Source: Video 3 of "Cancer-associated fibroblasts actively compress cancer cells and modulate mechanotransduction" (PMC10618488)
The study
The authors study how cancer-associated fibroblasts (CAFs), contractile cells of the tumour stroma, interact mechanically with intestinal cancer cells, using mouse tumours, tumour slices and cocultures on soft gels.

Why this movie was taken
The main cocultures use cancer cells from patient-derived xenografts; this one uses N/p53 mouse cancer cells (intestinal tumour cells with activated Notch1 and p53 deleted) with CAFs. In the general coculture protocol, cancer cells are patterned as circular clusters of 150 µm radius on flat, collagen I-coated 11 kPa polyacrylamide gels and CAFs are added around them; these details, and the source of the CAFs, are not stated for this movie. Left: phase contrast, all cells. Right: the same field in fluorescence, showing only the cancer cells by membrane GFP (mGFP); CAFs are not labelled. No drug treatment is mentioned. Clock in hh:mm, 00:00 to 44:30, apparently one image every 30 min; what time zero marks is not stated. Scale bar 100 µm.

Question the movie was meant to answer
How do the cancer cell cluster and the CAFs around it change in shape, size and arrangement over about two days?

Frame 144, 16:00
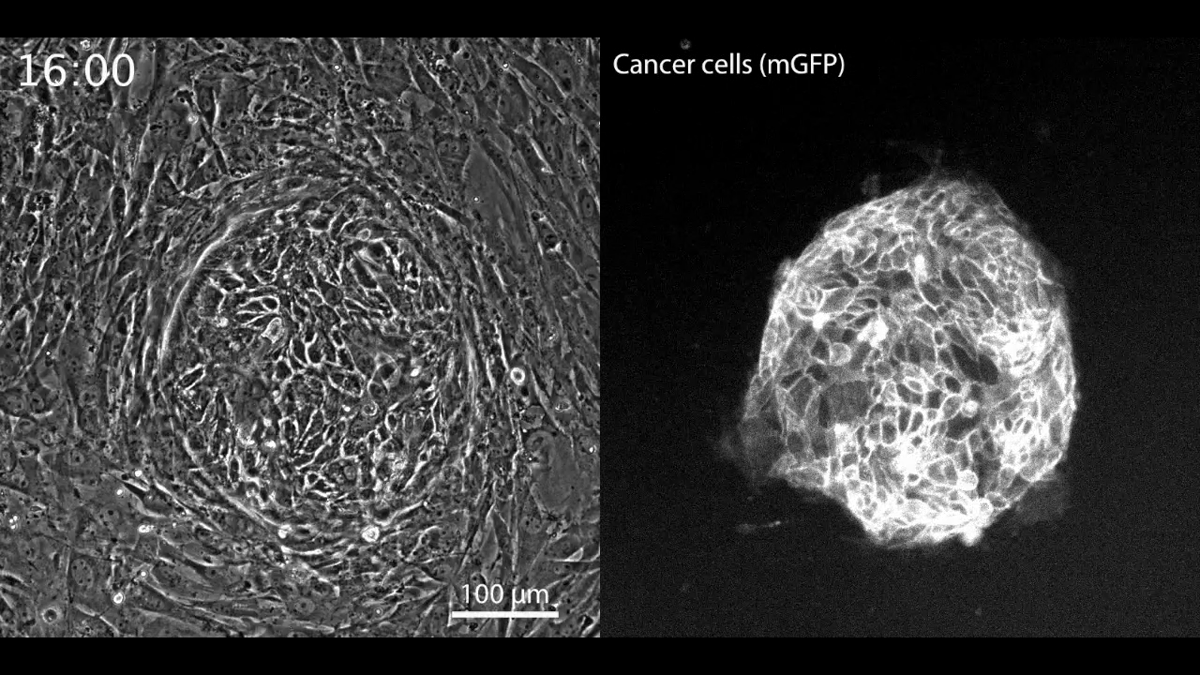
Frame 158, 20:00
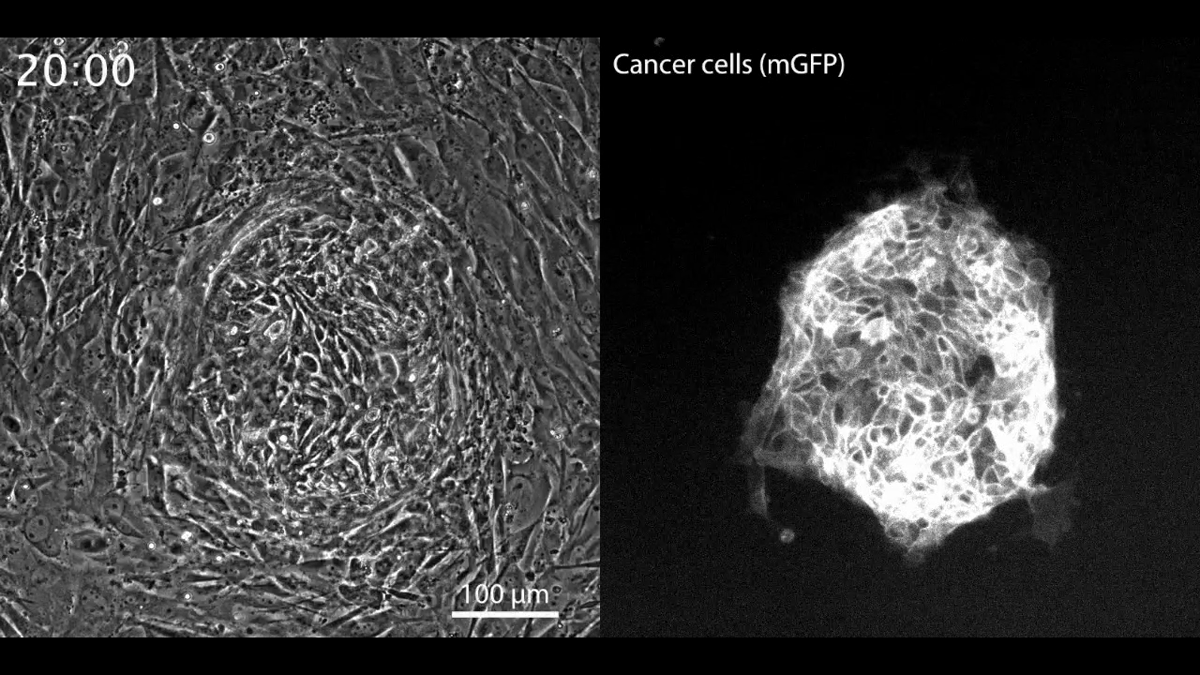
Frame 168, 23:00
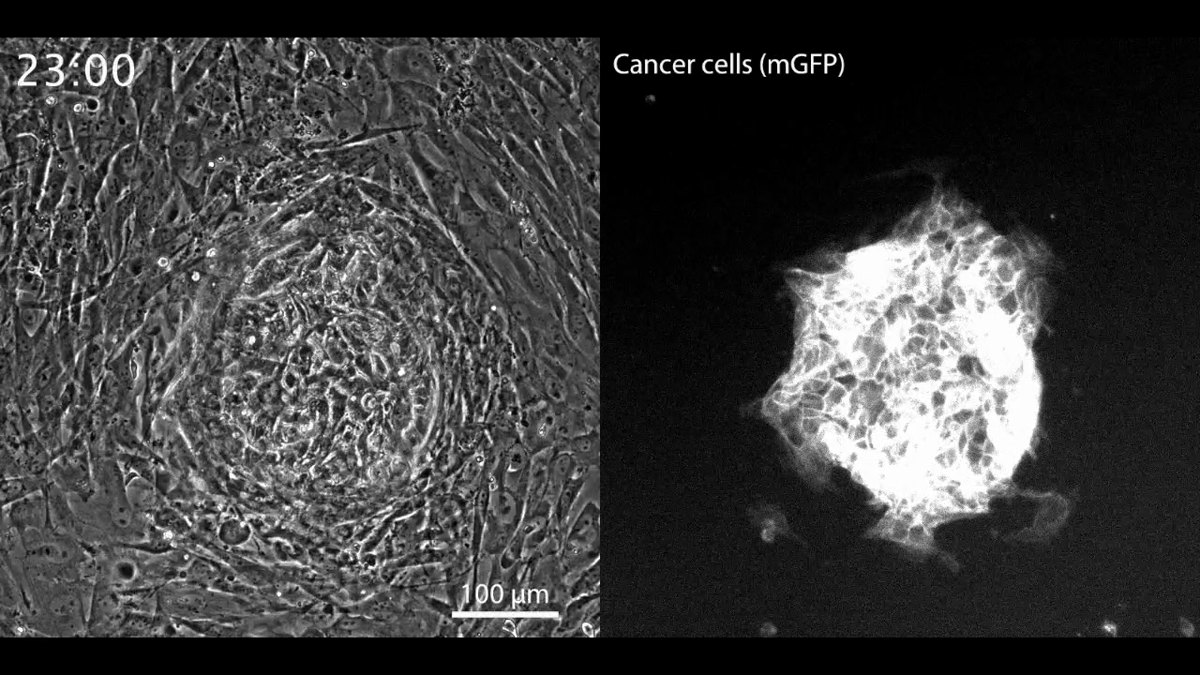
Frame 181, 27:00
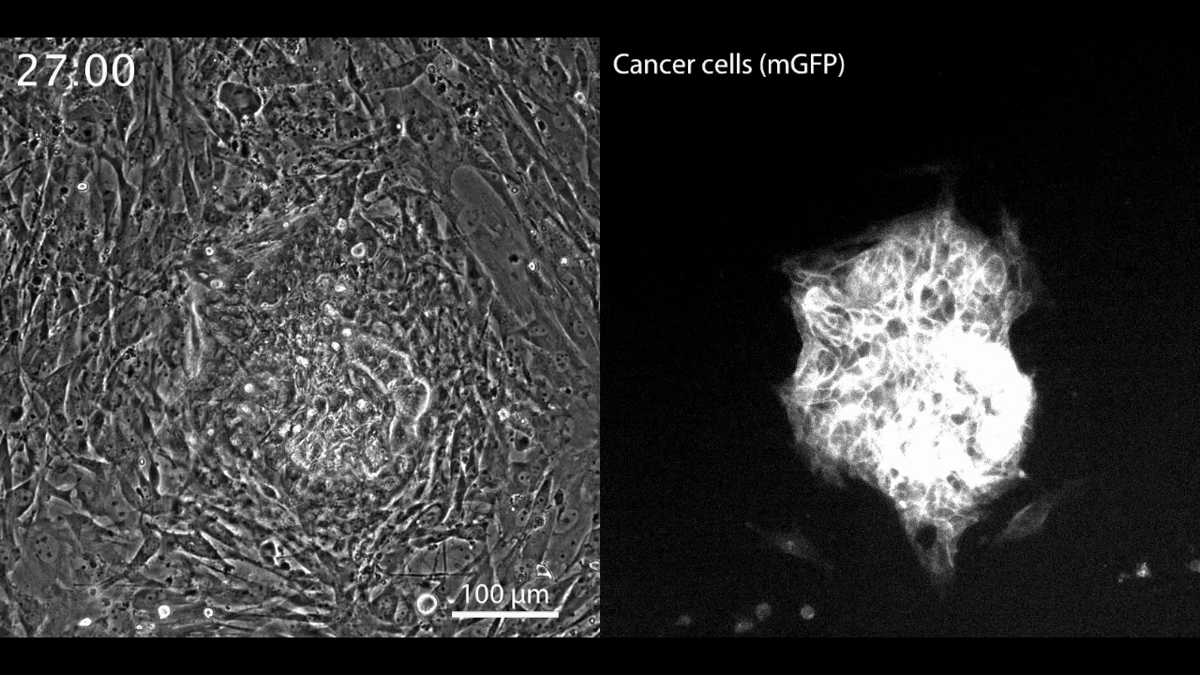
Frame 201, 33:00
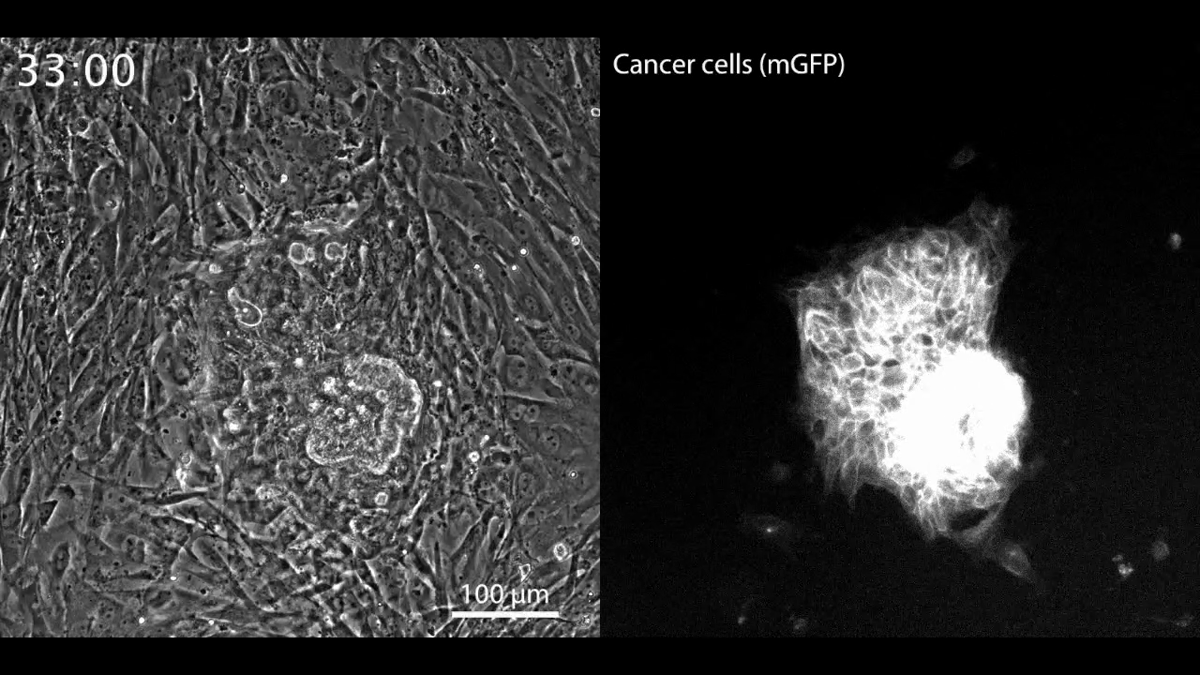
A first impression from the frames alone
The steep refractile edge retreats across the cluster while many mGFP cells remain outside it. Seen: from about 20:00 the sharp phase edge lies inside the mGFP outline. By the notes' estimates it encloses about 70% of the mGFP area at 23:00 and about 40% at 29:00, while the outline shrinks much less and then stops. A ring pushing only on the outer boundary would move both edges together. Inference: CAFs close over the outer cancer cells, so the effective ring is a ring of overlap and not the cancer-cell border. Alternative: the cancer cells gather into a mound by themselves and leave a thin skirt, with no CAF cover. The related labelled cocultures favour overlap, but CAFs are invisible in fluorescence here.

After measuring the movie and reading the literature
Fibroblast ring slides over tumour cells, leaving skirt
In one tumour-cell island the sharp edge moves inward while many tumour cells stay outside it, most likely because contractile fibroblasts slide over the top of them; the source paper already draws and explains this.

What cannot be tested here comes first: fibroblasts carry no label in this movie, so whether they cover the outer cancer cells is inferred from other data.

The observation is real in the single cluster shown (1 of 1). The steep phase edge and the GFP border of the cancer cells largely coincide until about 16:00 and have separated by 17:30-20:00. The inner edge encloses about 80% of the cancer-cell area at 20:00, 63% at 23:00, 31% at 29:00 and 17% at 39:00. Between 20:00 and 33:00 its area falls 79%, the outline 32%. Resolved GFP-lined cells fill the zone between. The percentages come from one set of hand-drawn contours. An automatic bright-core measure does not follow them, being distorted by saturation; the edge is lost between 23:00 and 27:00; and part of the last shrinkage coincides with a display change. None of this explains two edges already apart at 20:00.

The interpretation, that fibroblasts close over the outer cells, is supported by sister data. Sections of the same cell pair show labelled fibroblasts above cancer cells beside the bud, though some lie below and cover is uneven. In Video 2 the cells left outside the ring are mixed with fibroblast signal. Two edges appear in 3 of 3 comparable clusters with working fibroblasts, and in none of 1 with fibronectin-depleted fibroblasts. The authors' plot agrees: ring area about 0.93 of its start when depleted, 0.73 in controls. A myosin-knockout culture stays wide and flat. Blocking myosin or ROCK widens the ring in 1 of 1 field each. These functional tests were not made on this cluster, and no cancer-only movie was opened, so self-mounding is unlikely but not excluded.

The finding is in the source paper. Supplementary Fig. 5a shows what appears to be this field with the ring drawn inside the cancer-cell outline. The text says the ring slid on top of the cancer cells and led to a bud, and the theory models the overlap. Supplementary Fig. 8d again draws a cancer outline outside a compact mound. The nearest other paper opened describes fibroblasts spreading over confined spheroids.

Little is left: an area ratio for one field, and a possible twofold disagreement between figure and movie times, judged by eye. Neither is a new biological result. The first reader saw correctly and explained it as the authors do.

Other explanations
1) Cancer cells mound by themselves, leaving a thin skirt with no CAF cover: about 6%. For: CAFs invisible here, no cancer-only movie opened. Against: sections in Supp. Fig. 5b,c; flat clusters with fibronectin-depleted or myosin-knockout CAFs.
2) Optical effect (defocus, halo, mGFP glare): about 2%. For: saturation and display clipping. Against: edges separate at 17:30-20:00, before the steep mound; membranes resolved in the skirt.
3) The late mound edge is the bud's own side and not the earlier ring: about 20%, as a partial modification that can coexist with the main explanation. For: edge lost at 23:00-27:00 and the polygon area drops from 63% to 30% across that gap. Against: the authors draw it as the ring.
4) Outer cells migrating outward: minor. A few mGFP cells do extend at the bottom and lower right, but the outline shrinks overall.

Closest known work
Nearest: PMC10618488 (source, opened): what appears to be the same field, the same two contours, the same explanation, with sections, controls and model. Left as new: only the inner-to-outer area ratio over time for this one field, which I did not find plotted. PMC10869726 (opened, passages): fibroblasts spread over cancer-cell spheroids confined in alginate shells; same covering, but in 3D capsules, needing confinement and lost within 10 h of release; no closing ring on a flat gel in the passages read.

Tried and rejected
Automatic ring from bright mGFP: does not follow the hand polygons, distorted by saturation and display scaling. Automatic white ring in Video 2 failed, contour not closed in 13 of 13 frames tried; read by eye. Dashed-line area in Video 5 biased by line thickness; only the existence of two contours is used. Repeated frames and background clipping checked. Video 6 used only for ring relaxation, no cancer outline.

